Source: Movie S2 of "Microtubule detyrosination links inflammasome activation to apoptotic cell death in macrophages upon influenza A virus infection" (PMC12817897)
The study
The authors infect macrophages derived from the human THP-1 cell line with influenza A virus (A/Puerto Rico/8/1934), sort dying cells by their shape, and ask how the inflammasome and the microtubule cytoskeleton relate to the way cells die.

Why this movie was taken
It is one of two time-lapse movies in the basic description of how infected macrophages change shape. The cells stably express GFP-ASC (green); ASC is an inflammasome adaptor protein that gathers into a compact speck when the inflammasome is activated. The grey image is label-free holotomography, in which contrast comes from differences in refractive index, showing membranes and internal structures. Cells were infected at a multiplicity of infection of 10; no drug treatment is mentioned. Imaging began 16 h after infection, at 37°C and 5% CO2, one frame every 5 min for 10 h. The printed clock gives hours:minutes from the start of imaging. In the matching figure a red arrowhead marks an ASC speck; the one in the first frame presumably does too. No scale bar is visible in the frames supplied.

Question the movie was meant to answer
How do the shape, surface and surroundings of infected macrophages, including one with an ASC speck, change over time?

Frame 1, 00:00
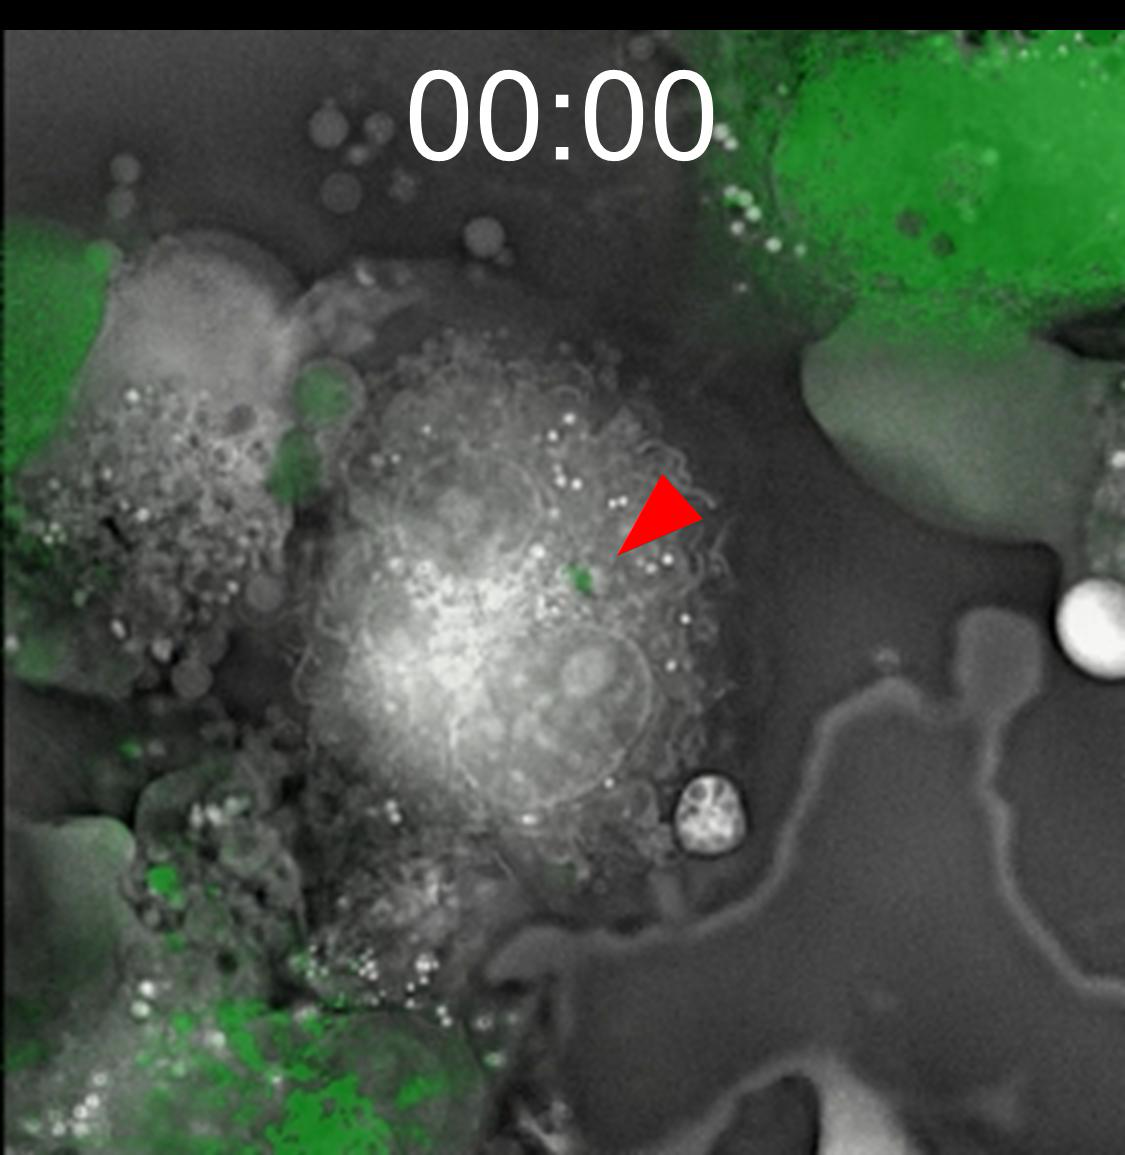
These human THP-1 macrophages have carried influenza A virus for 16 h. In a resting macrophage, GFP-ASC is spread through the cytoplasm and nucleus. When a sensor such as NLRP3 detects infection, ASC polymerises, usually into one perinuclear speck that activates caspase-1. In other work caspase-1 cleaves gasdermin D, whose pores can swell and rupture the cell, although infected macrophages can also die by apoptosis or necroptosis. The movie asks what shape changes accompany these fates.

The marked macrophage has probably passed the inflammasome switch: its GFP-ASC is concentrated in a single speck beside the nuclear region, with almost none left diffuse, as expected if the speck recruited the pool. Weak expression, leakage or a speck engulfed from a dying neighbour could also give this picture; macrophages take up released specks in other work (PMC9174887). It has not disintegrated. Two rounded nuclear outlines with dense nucleoli remain distinct, so it is either binucleate or overlaps another cell, and granular organelles crowd between them. Its margin is thrown into fine, wavy folds or filaments, possibly slack membrane or retraction fibres.

Its neighbours are in different states. One keeps diffuse ASC so bright that a speck could be hidden in it, while others extend smooth, organelle-poor bulges, suggesting membrane detached from the cortex and filled with fluid cytosol. Free round vesicles suggest earlier blebbing. A single frame cannot show whether the marked cell's membrane is still intact.

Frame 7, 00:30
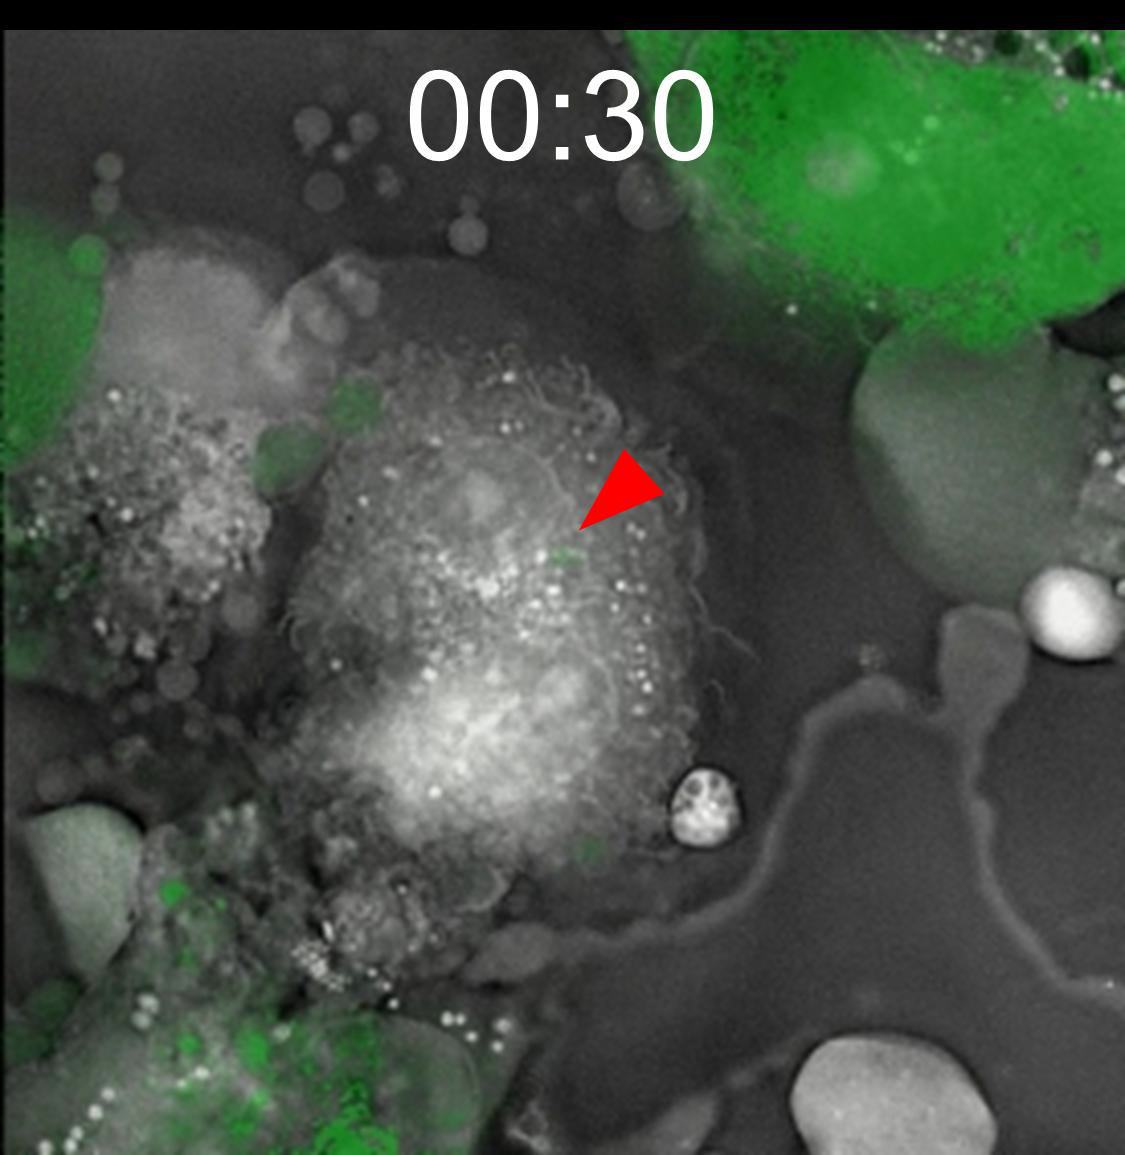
The marked macrophage is still holding together half an hour after its ASC speck was first seen, so here a speck has not led straight to disintegration. In the study's companion movie, by contrast, a macrophage becomes a swollen, emptied ghost within about 15 minutes of its speck appearing. The single speck stays close to the nuclei, but its signal roughly halves while ASC-carrying vesicles beside the cell lose only about a fifth. Bleaching therefore explains only part of the fading; focus, loosening or degradation of the speck must add to it, and this movie cannot separate them. The brightest organelle-rich region moves from beside the lower nucleus to over it, through transport, settling or a change in focal plane. At the margin, the folds and threads bend and change shape from one frame to the next, and some now project freely. That favours loose, flexible membrane over taut retraction fibres. None of this proves the membrane is sealed, since gasdermin pores are too small to see.

Nearby, a neighbour's organelle-poor bulge rounds up from a tapered shape, mostly in the first 15 minutes, and another smooth body below becomes oval. Internal pressure and lost anchorage probably drive this. The brightest neighbour keeps its ASC diffuse, without an obvious speck.

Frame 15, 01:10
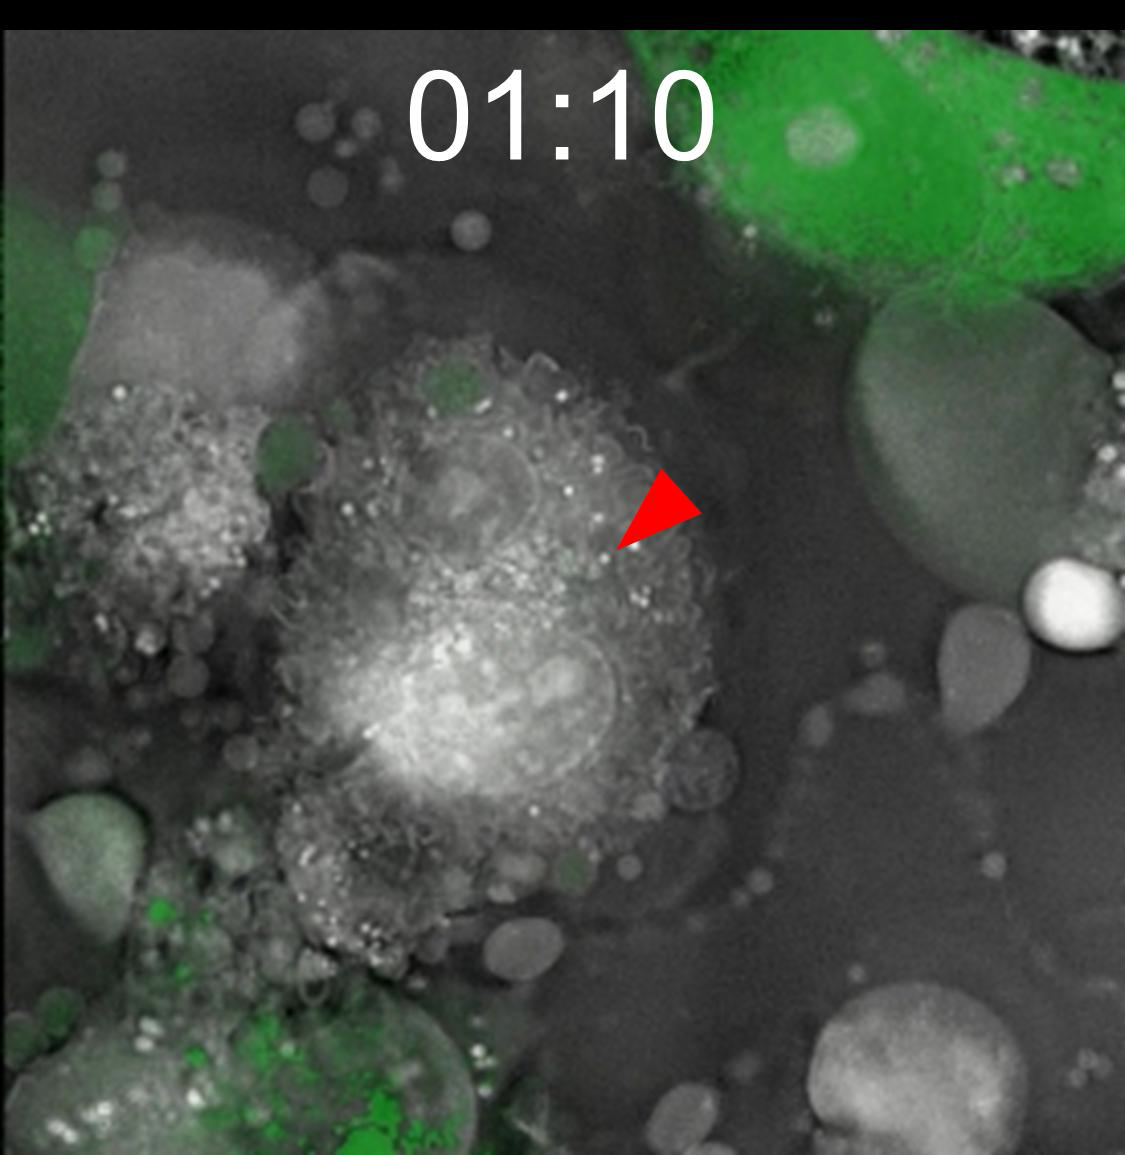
The infected cells are now shedding and losing material around a speck-bearing macrophage that itself stays together. Between 00:35 and 00:45 a long neighbouring process breaks into a row of beads, leaving a bulbous swelling along it as a separate teardrop. That speed suggests pearling: when internal support, perhaps microtubules, fails, membrane tension pinches a tube into vesicles. Dying monocytes form beaded protrusions in other work (PMC4490561), but no cytoskeleton is labelled here.

Between 00:35 and 00:40, the dense, vacuolated body touching the marked cell turns into a pale, slightly larger sphere. It probably lost membrane integrity, so its concentrated contents escaped and water entered, leaving a low-index ghost.

The marked macrophage keeps its speck, but only faintly: the signal is down to about a quarter of its first value, while ASC-carrying vesicles nearby keep about two thirds, so bleaching alone does not account for it. The speck may be drifting out of focus, loosening or being degraded. The two nuclei stay distinct and the margin keeps rippling. Granules still crowd between the nuclei, so the organelle mass has not simply moved downward. A vesicle carrying diffuse ASC moves onto the cell's upper edge, by capture or drift.

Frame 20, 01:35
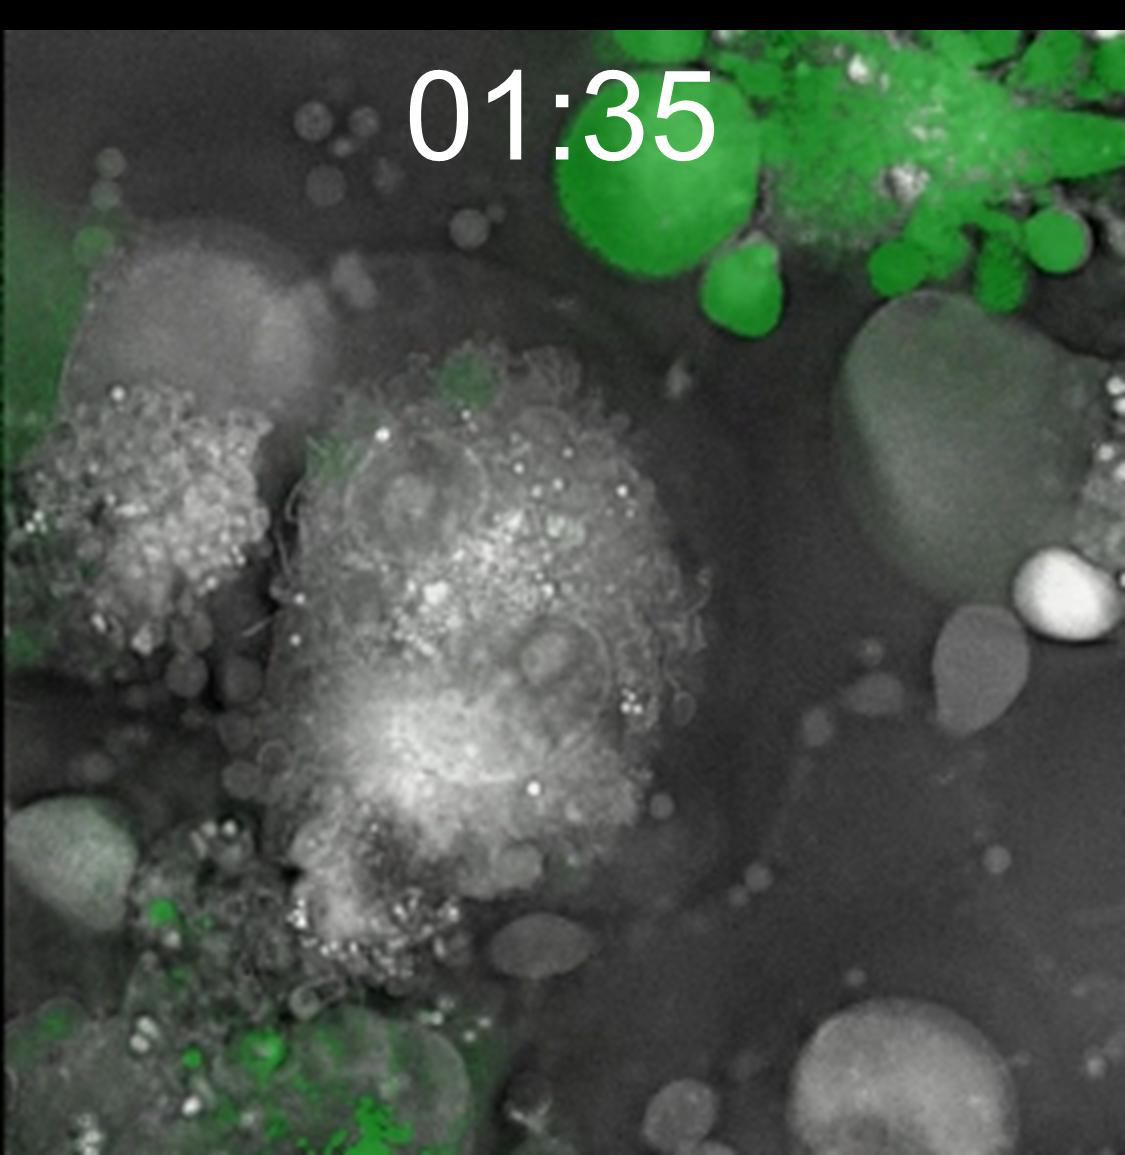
The brightly ASC-expressing neighbour has abruptly entered a blebbing, contractile state, while the marked macrophage changes slowly. The neighbour keeps a broad, spread margin through 01:30; by 01:35 it has drawn back into a granular core with smooth, round blebs. Actomyosin contraction probably drives cytosol through places where membrane has come off the cortex, while organelles stay behind. The blebs are full of diffuse GFP-ASC, so much protein is still inside, but the signal is at its display ceiling and could hide both a leak and a speck. The rounding and blebbing resemble apoptosis with caspase-3-activated ROCK1 more than pyroptotic rupture, but no caspase is reported here and part of the cell lies outside the field.

The marked macrophage's two nuclei still stand out, and its margin still carries loose folds and small loops. Its speck lingers as a trace on a small rounded body at 01:25 to 01:30 and is no longer clear at 01:35, the end of a gradual loss over more than an hour. Focus may contribute, but organelles around it stay sharp, so dispersal or degradation is possible. Two ASC-carrying vesicles at the upper edge lose their crisp outlines, through focus, flattening or rupture; the pale sphere at the lower edge disappears between 01:20 and 01:25, by collapse or drift.

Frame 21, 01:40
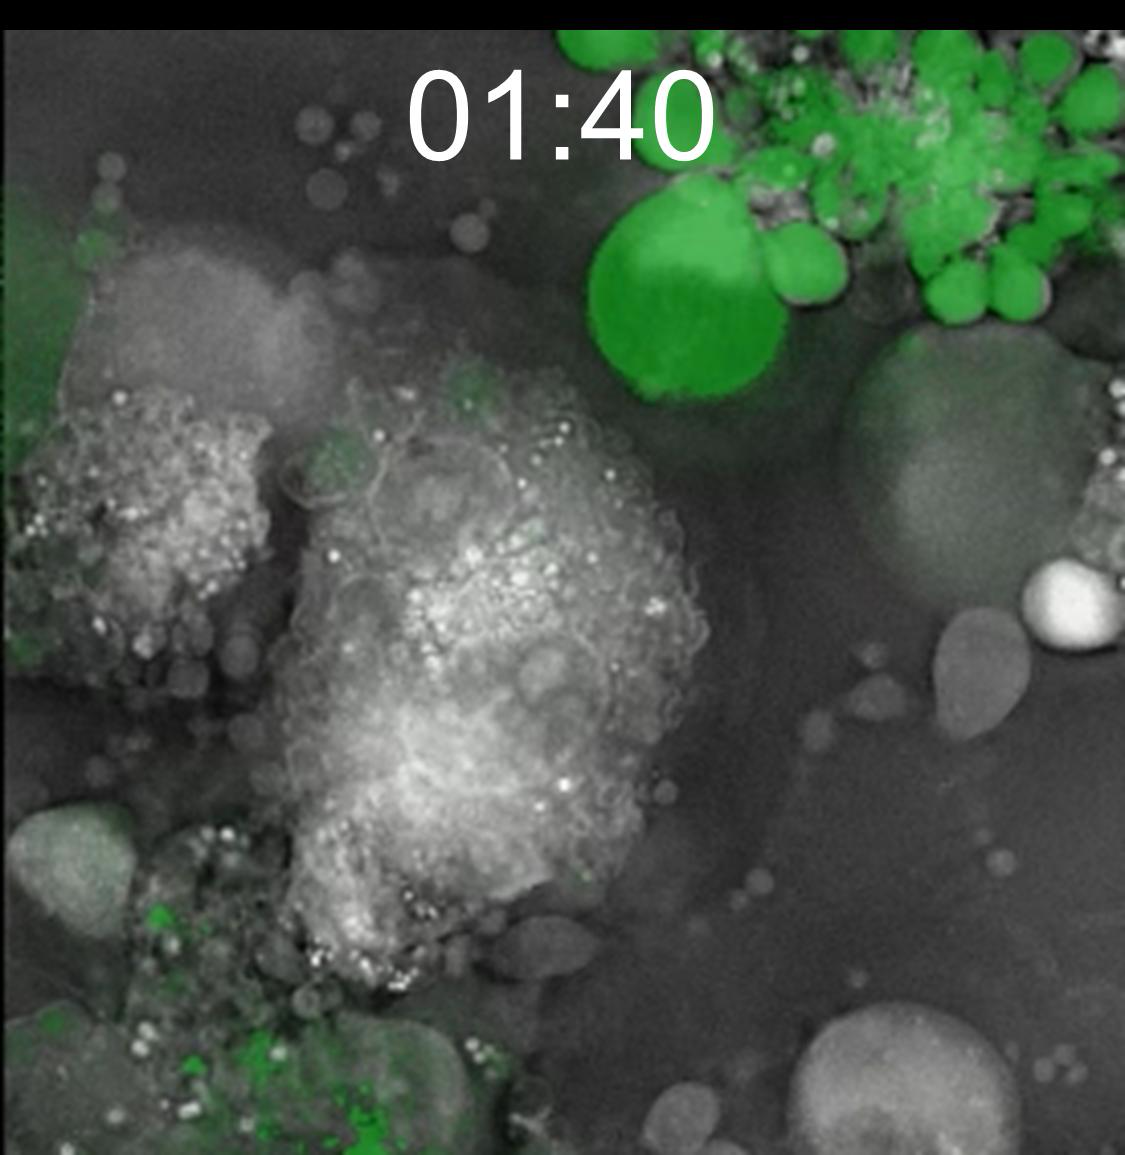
The brightly ASC-expressing neighbour is moving from blebbing toward fragmentation. In five minutes its fairly continuous granular core separates into a cluster of round lobes with gaps between them, and a very large bleb now sits farther out as a nearly perfect sphere. Such rounding suggests that fluid pressure and membrane tension are shaping the bleb with little cortical resistance; whether it has pinched off is unclear. The lobes hold diffuse GFP-ASC and keep a high refractive index, so they have not emptied. The GFP signal is at its display ceiling, however, so partial leakage or a speck could go unseen. The picture still fits apoptosis best.

The pale, organelle-poor bulge beside it also grows rounder, probably through lost anchorage or through contact with the moving blebs.

The marked macrophage stays whole with both nuclei, its margin now showing more small, scalloped loops. At its upper edge a weakly ASC-carrying vesicle again has a sharp round outline, so focus best explains its earlier blurring.

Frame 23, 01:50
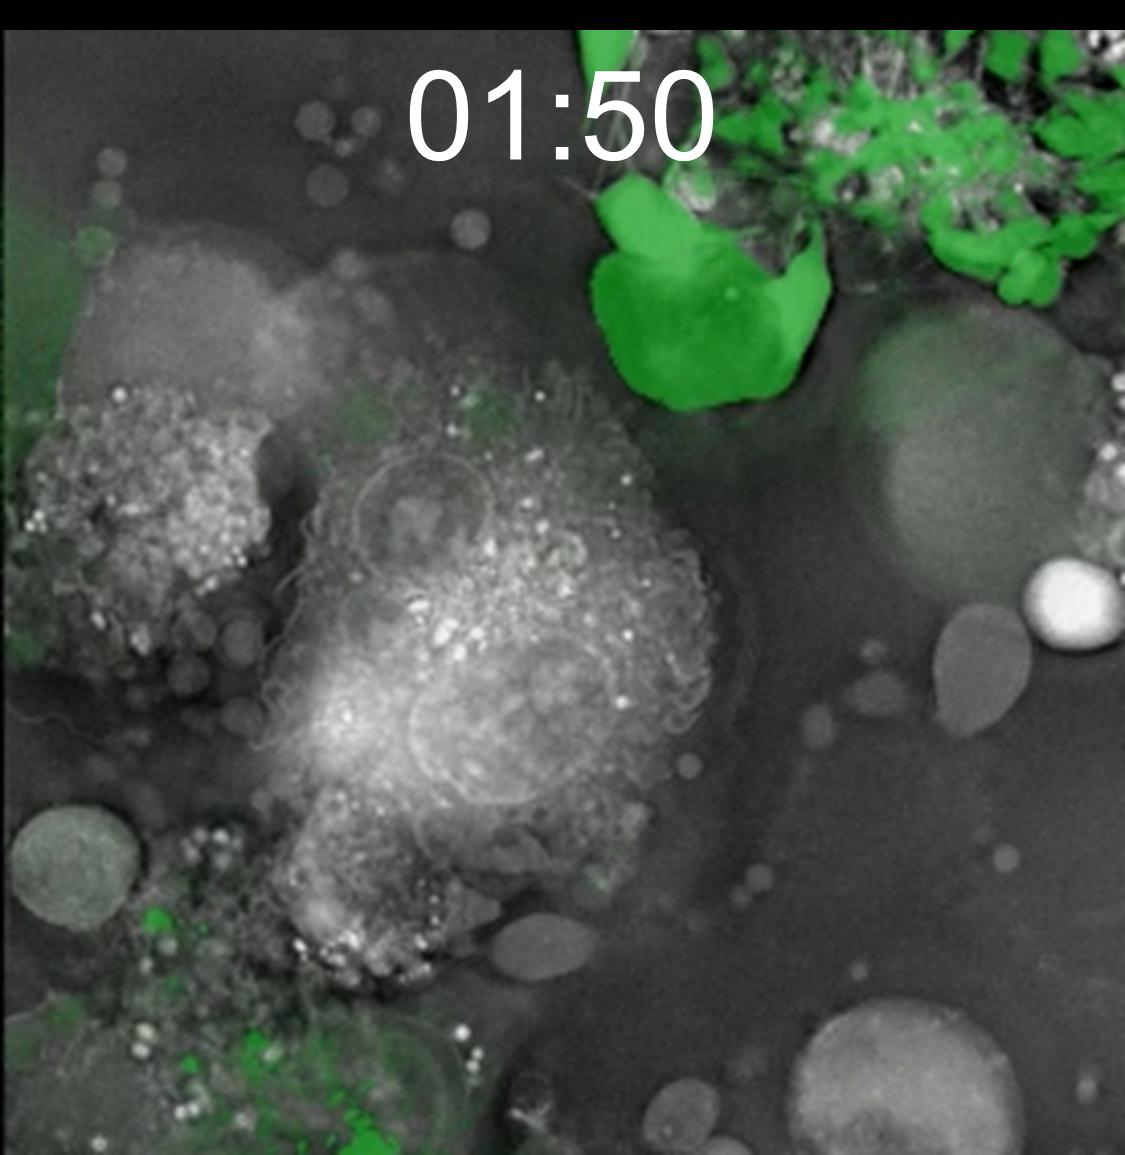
The brightly ASC-expressing neighbour has passed from pressure-rounded blebbing into a phase where its lobes are pulled or slackened out of shape. Its largest bleb flattens into an oval by 01:45, and by 01:50 it is angular, with pointed lobes and thin threads running toward the granular core; smaller blebs also become angular or flattened. Probably pressure has fallen while adhesion, tethers or a re-formed actin cortex now pull on the membrane. The threads resemble the protrusions that help fragment apoptotic cells in other work, but strands left by retraction are also possible. The side lobes become optically denser as they shrink, which suggests water loss with contents retained and argues against wholesale rupture; the GFP-ASC signal, at its display ceiling, cannot show minor leakage.

By contrast, a weakly ASC-carrying body below the marked macrophage rounds from a tapered shape into a sphere, probably through lost anchorage or swelling.

The marked macrophage stays whole, its margin still fringed with loose threads. Both nuclear rims are now sharp, the lower mostly through focus, and neither nucleus looks collapsed or fragmented, unlike late apoptosis.

